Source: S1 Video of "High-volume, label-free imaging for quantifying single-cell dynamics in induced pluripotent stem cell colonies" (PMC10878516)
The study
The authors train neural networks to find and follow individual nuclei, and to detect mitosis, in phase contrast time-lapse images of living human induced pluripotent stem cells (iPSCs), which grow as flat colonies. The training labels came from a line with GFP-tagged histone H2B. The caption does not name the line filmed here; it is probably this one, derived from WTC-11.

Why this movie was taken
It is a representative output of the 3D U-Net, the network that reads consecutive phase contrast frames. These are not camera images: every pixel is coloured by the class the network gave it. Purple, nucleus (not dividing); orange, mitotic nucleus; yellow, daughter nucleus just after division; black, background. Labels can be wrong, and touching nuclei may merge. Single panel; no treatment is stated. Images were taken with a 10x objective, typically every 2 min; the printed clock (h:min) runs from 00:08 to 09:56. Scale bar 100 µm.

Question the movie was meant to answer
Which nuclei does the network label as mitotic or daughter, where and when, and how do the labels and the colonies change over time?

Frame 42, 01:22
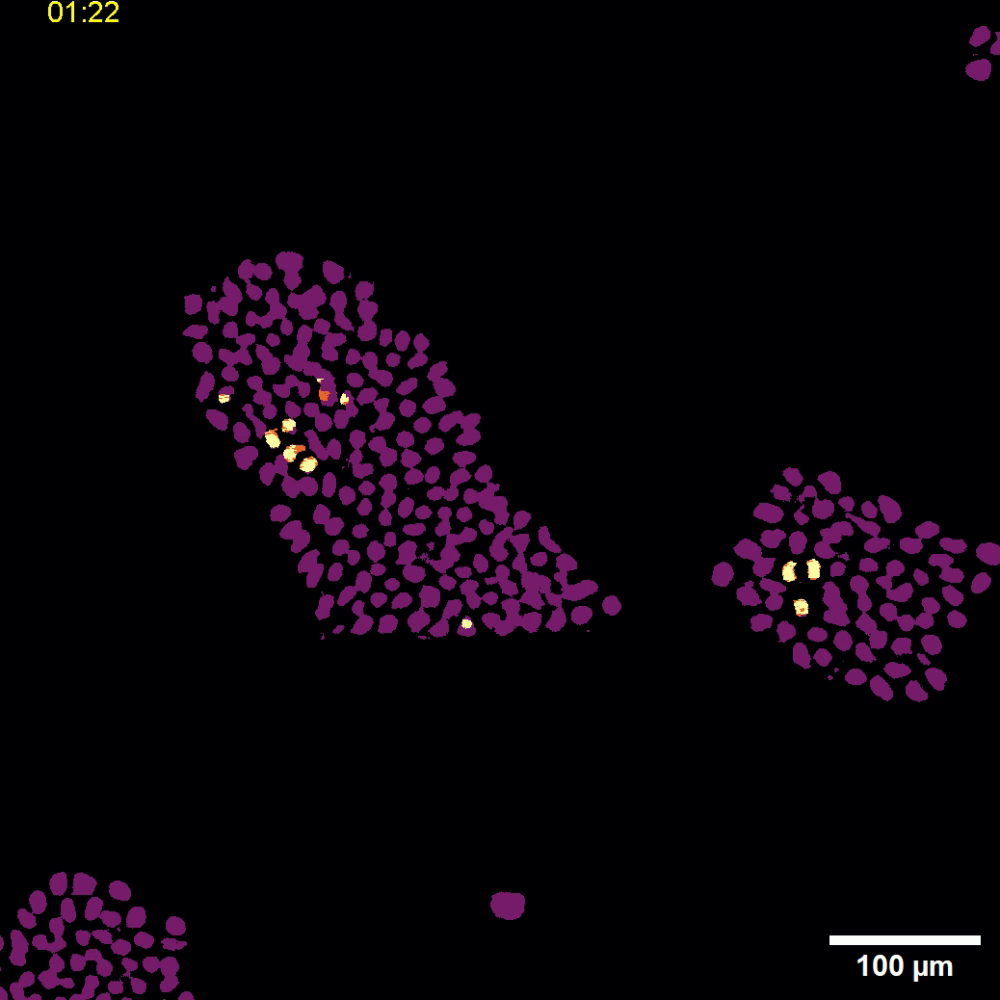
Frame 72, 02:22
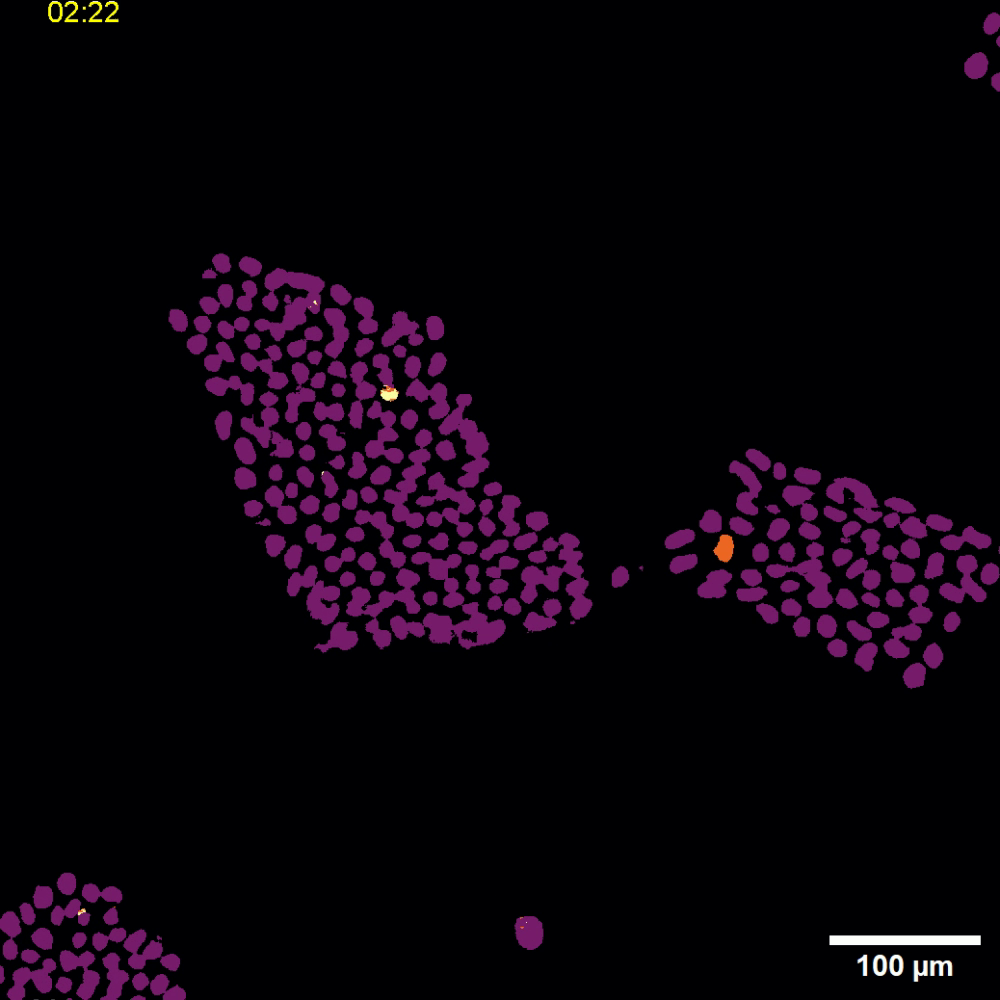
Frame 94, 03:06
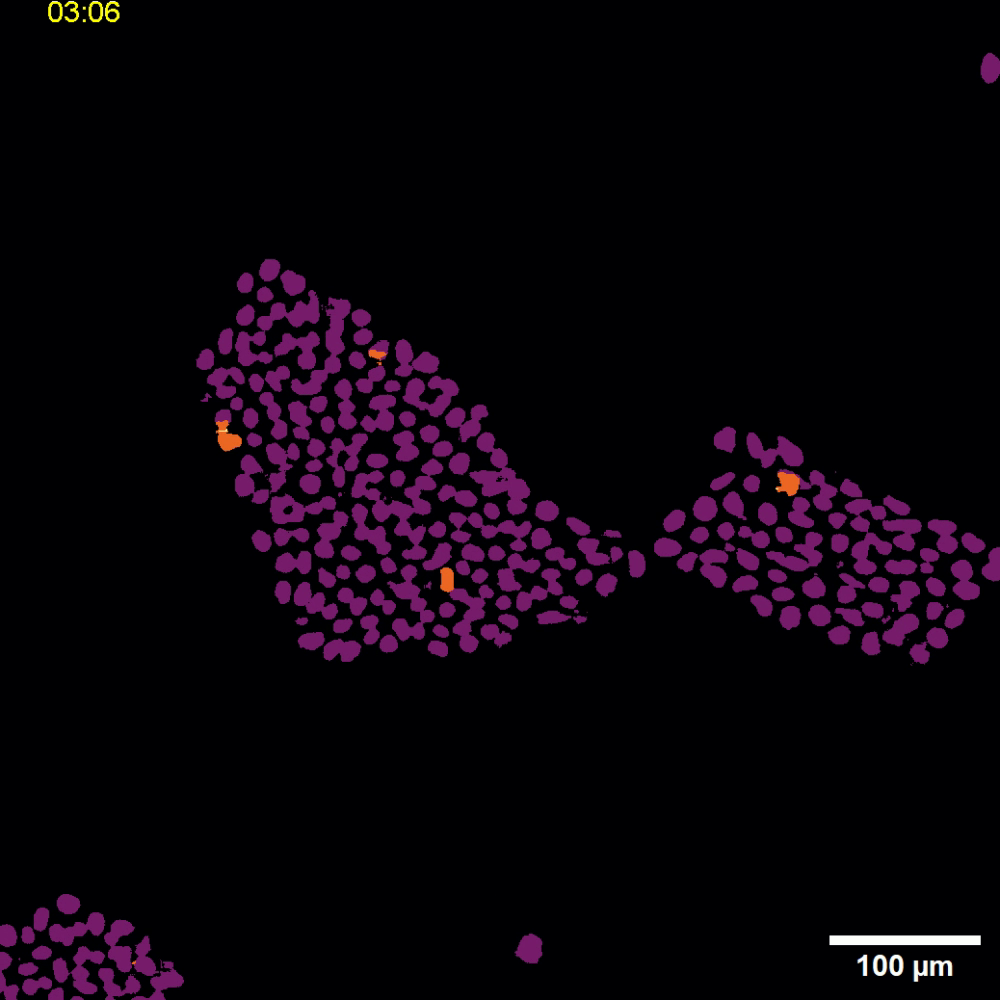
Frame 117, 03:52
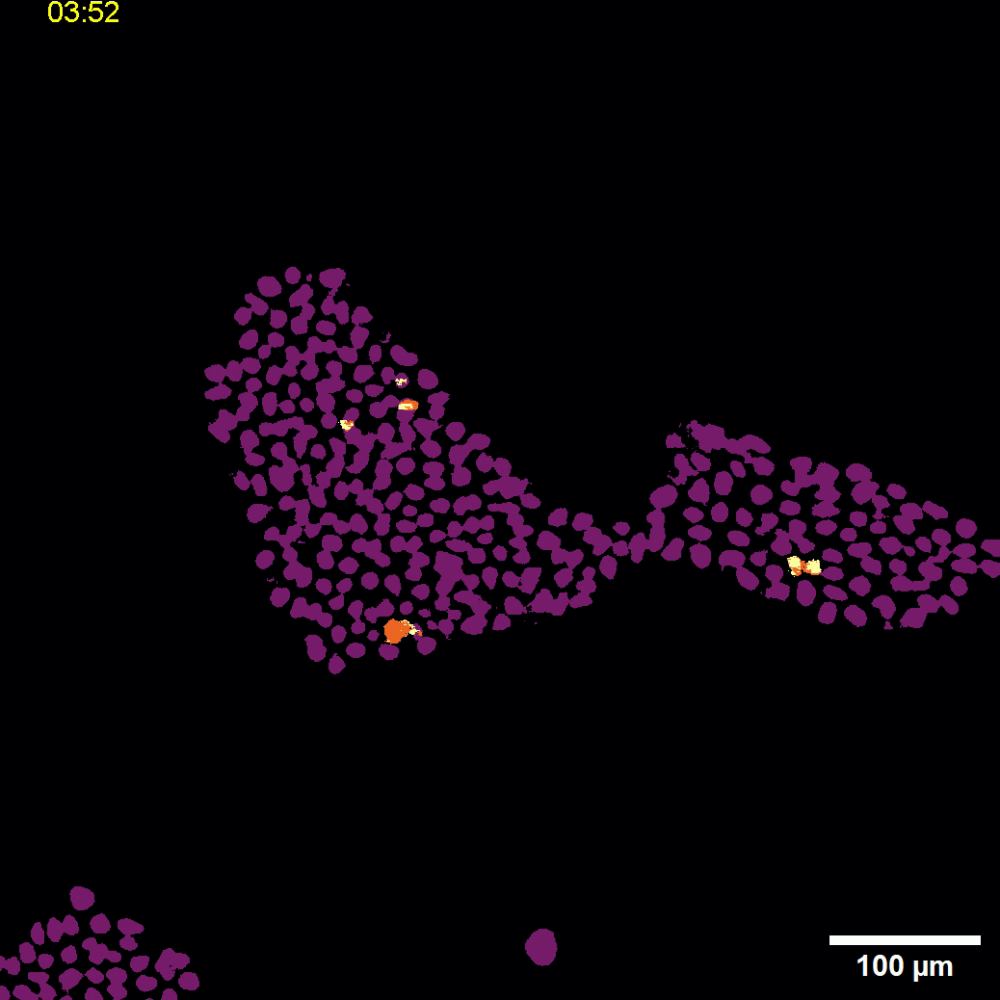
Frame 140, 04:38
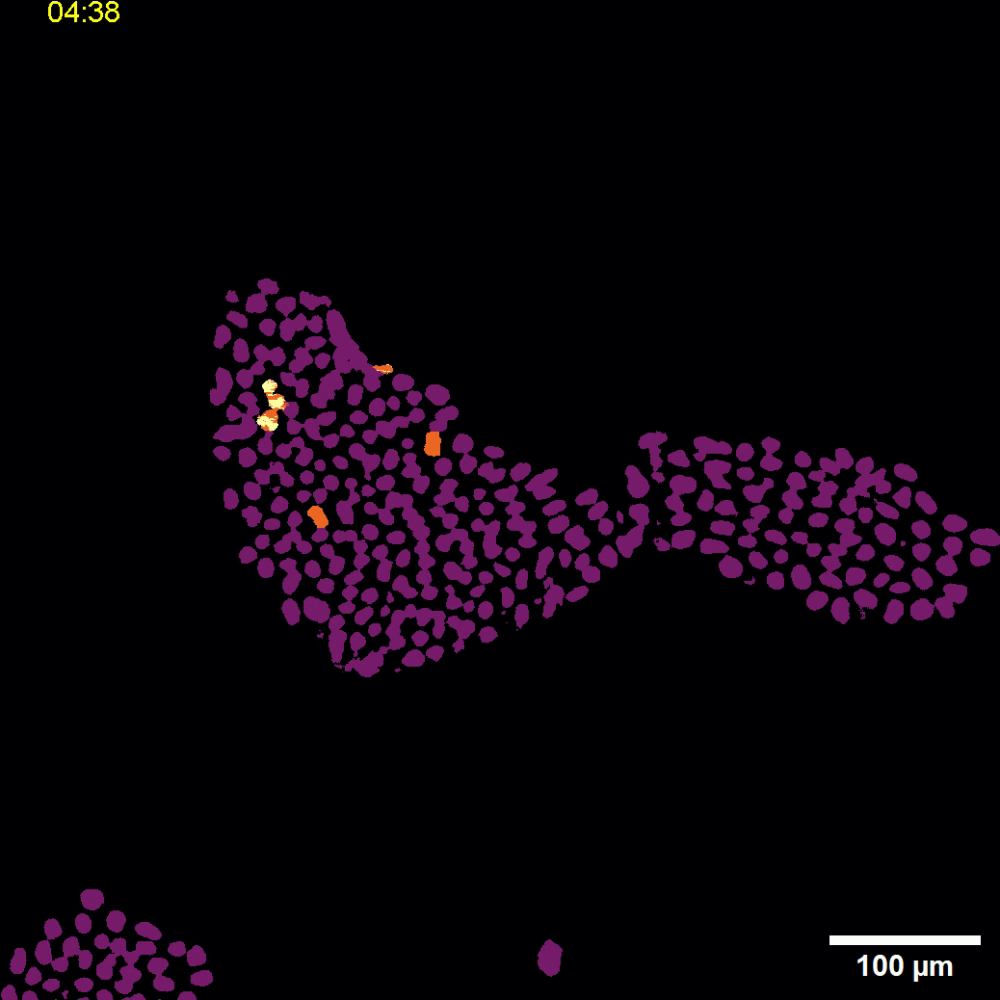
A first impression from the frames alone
Daughters in the smaller colony mostly separate along its stretch axis. Seen: in the sampled frames most clear pairs in the smaller colony lie roughly along the line of elongation (for example 01:22, 02:38, 03:52, 05:10, 06:34, 06:50, 07:08, 07:58, 08:14, 09:56). Pairs in the large colony point in more varied directions, such as near vertical at 05:10 and 09:56 and diagonal at 07:58. The notes compared daughters with their own plate but not with the tissue axis. Established: in other epithelia, cell elongation and tension can orient spindles. Inference: the pulled-out colony may align its spindles, and these divisions would then help lengthen it. This is an impression from selected frames, not a full count.

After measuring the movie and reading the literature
Stem cells divide along their colony's stretch axis
In one small human stem cell colony being drawn out sideways, 22 of 28 clear daughter pairs separated within 30° of the colony's long axis, while in the larger neighbouring colony only 17 of 51 did, about what chance gives.

The reader's impression survives a full count, in one colony of one movie. Of 28 well-resolved daughter pairs in the small colony, later the right arm of the joined sheet, 22 lie within 30° of the colony axis and one clearly crosses it (R=0.75, p~1e-7). Crops confirm real pairs. Metaphase plates agree more loosely: 22 of 36 within 30°, 5 beyond 60°. Phase-contrast tracks in S3 reproduce the angles to a median 4° in 21 of the divisions, 8 from this colony. In the large colony the same method finds no common direction in 51 pairs (R=0.10), so a simple horizontal bias is unlikely. Alignment is tight before frame 95 (R=0.96, n=7) and loosens later.

Tests that are missing come first: no force, cell outline or perturbation is available, and no other colony repeats the result, so cause is untested. The best-supported account is that cells divide along their own long axis and that this colony's cells already lie parallel. Its nuclei are ordered along the same direction; those of the large colony hardly are. Pairs follow surrounding nuclei in both (20 of 28, 25 of 50 within 30°), and where the mother could be followed her nuclear axis predicts the daughters (8 of 12, 9 of 15). While the large colony was elongated, only 2 of its 11 early pairs followed its length.

Several measurements do not fit. In the lower-left colony, cut by the frame edge, 6 of 7 pairs follow its visible axis and only 1 of 7 the local nuclei. The two earliest small-colony pairs miss the colony axis by 46° and 27°. The nuclear link is marginal in the large colony after frame 110 (20 of 40, shuffle p=0.05) and absent for its six most elongated mothers. Late in the small colony nuclear order fades while pairs stay mostly near horizontal, which could suit tension, but only 4 of 8 lie within 30° of either cue. Strain rate is a weak predictor. That these divisions lengthen the colony was not tested.

The parts of the source paper opened do not measure division direction. The nearest paper opened found no interphase-axis rule in mouse cells leaving naive pluripotency; human iPSC work measured tilt to the apical surface. What is left as new is in-plane co-orientation in a flat human iPSC colony.

Verdict: a solid observation, probably an ordinary mechanism in a little-studied setting, not yet repeated.

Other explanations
1. Tension acting on the spindle beyond cell shape; about 15%, untested. Local strain-rate axis is a weak predictor: small 11/22 within 30°, 6/22 beyond 60° (uniform p=0.05, shuffle 0.008); large 18/46, 14/46 beyond 60° (p=0.21).
2. Colony outline or boundary sets the axis; about 10%. For: small colony 22/28, lower-left 6/7. Against: large colony 17/51, and 2/11 early. Shuffling within the small colony cannot test it (p~0.18), because its axis barely changes.
3. Image or network bias to horizontal; about 3%. Against: large colony R=0.10; plates and S3 tracks agree; training used rotated images. For: 23/51 large-colony pairs lie within 30° of horizontal (17 expected), and the lower-left pairs are also mostly horizontal.
4. Frame selection or chance; under 1% for the alignment itself.
5. Daughters pushed round after division; about 2%: plates already predict the axis.
6. Divisions lengthen the colony: untested. Visible aspect rises 1.24 to 2.5 by about 04:18, then falls to about 1.6, but depends on the frame edge and a moving neck cut.

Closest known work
Nearest opened: PMC8349555 (passages): mouse ES cells in 3D colonies. States the long-axis rule, but cells leaving naive pluripotency did NOT follow the interphase long axis; they followed an elongated metaphase shape. Left as new here: in-plane co-orientation of divisions in one flat human iPSC colony, with the mother's nuclear axis predictive in 17 of 27 followed cells.
PMC12179144 (passages): human iPSC spindle angle to the apical surface under Hedgehog signalling; no in-plane colony alignment in the passages seen.
PMC7850623 (passages): epithelial colonies elongate mainly by cell elongation; division is one term of the shear budget. Not pluripotent.
Abstract only: PMC6381790, stretched Xenopus tissue divides by cell shape, not tissue stress; PMC13691091, principal stress supersedes cell shape in dense epithelia; PMC11165716, stress reorients Drosophila divisions in metaphase.
Four searches aimed at pluripotent colonies returned no report of in-plane division aligned to colony stretch; the search covers open titles and abstracts only.

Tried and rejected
S3 colour-track split detection for hours 10-14: failed its positive control, so its flat results (R=0.20 to 0.25 in the small-colony region) are not evidence either way. First S3 registration was scale-biased and was redone. Strain-rate axis as predictor: weak. Lower-left colony: n=7, cut by the frame edge; too few to decide, but reported as counter-evidence. One script gave no output. Tests needed but not possible here: myosin II inhibition, cell outlines, force maps, labelled divisions in other isolated colonies.

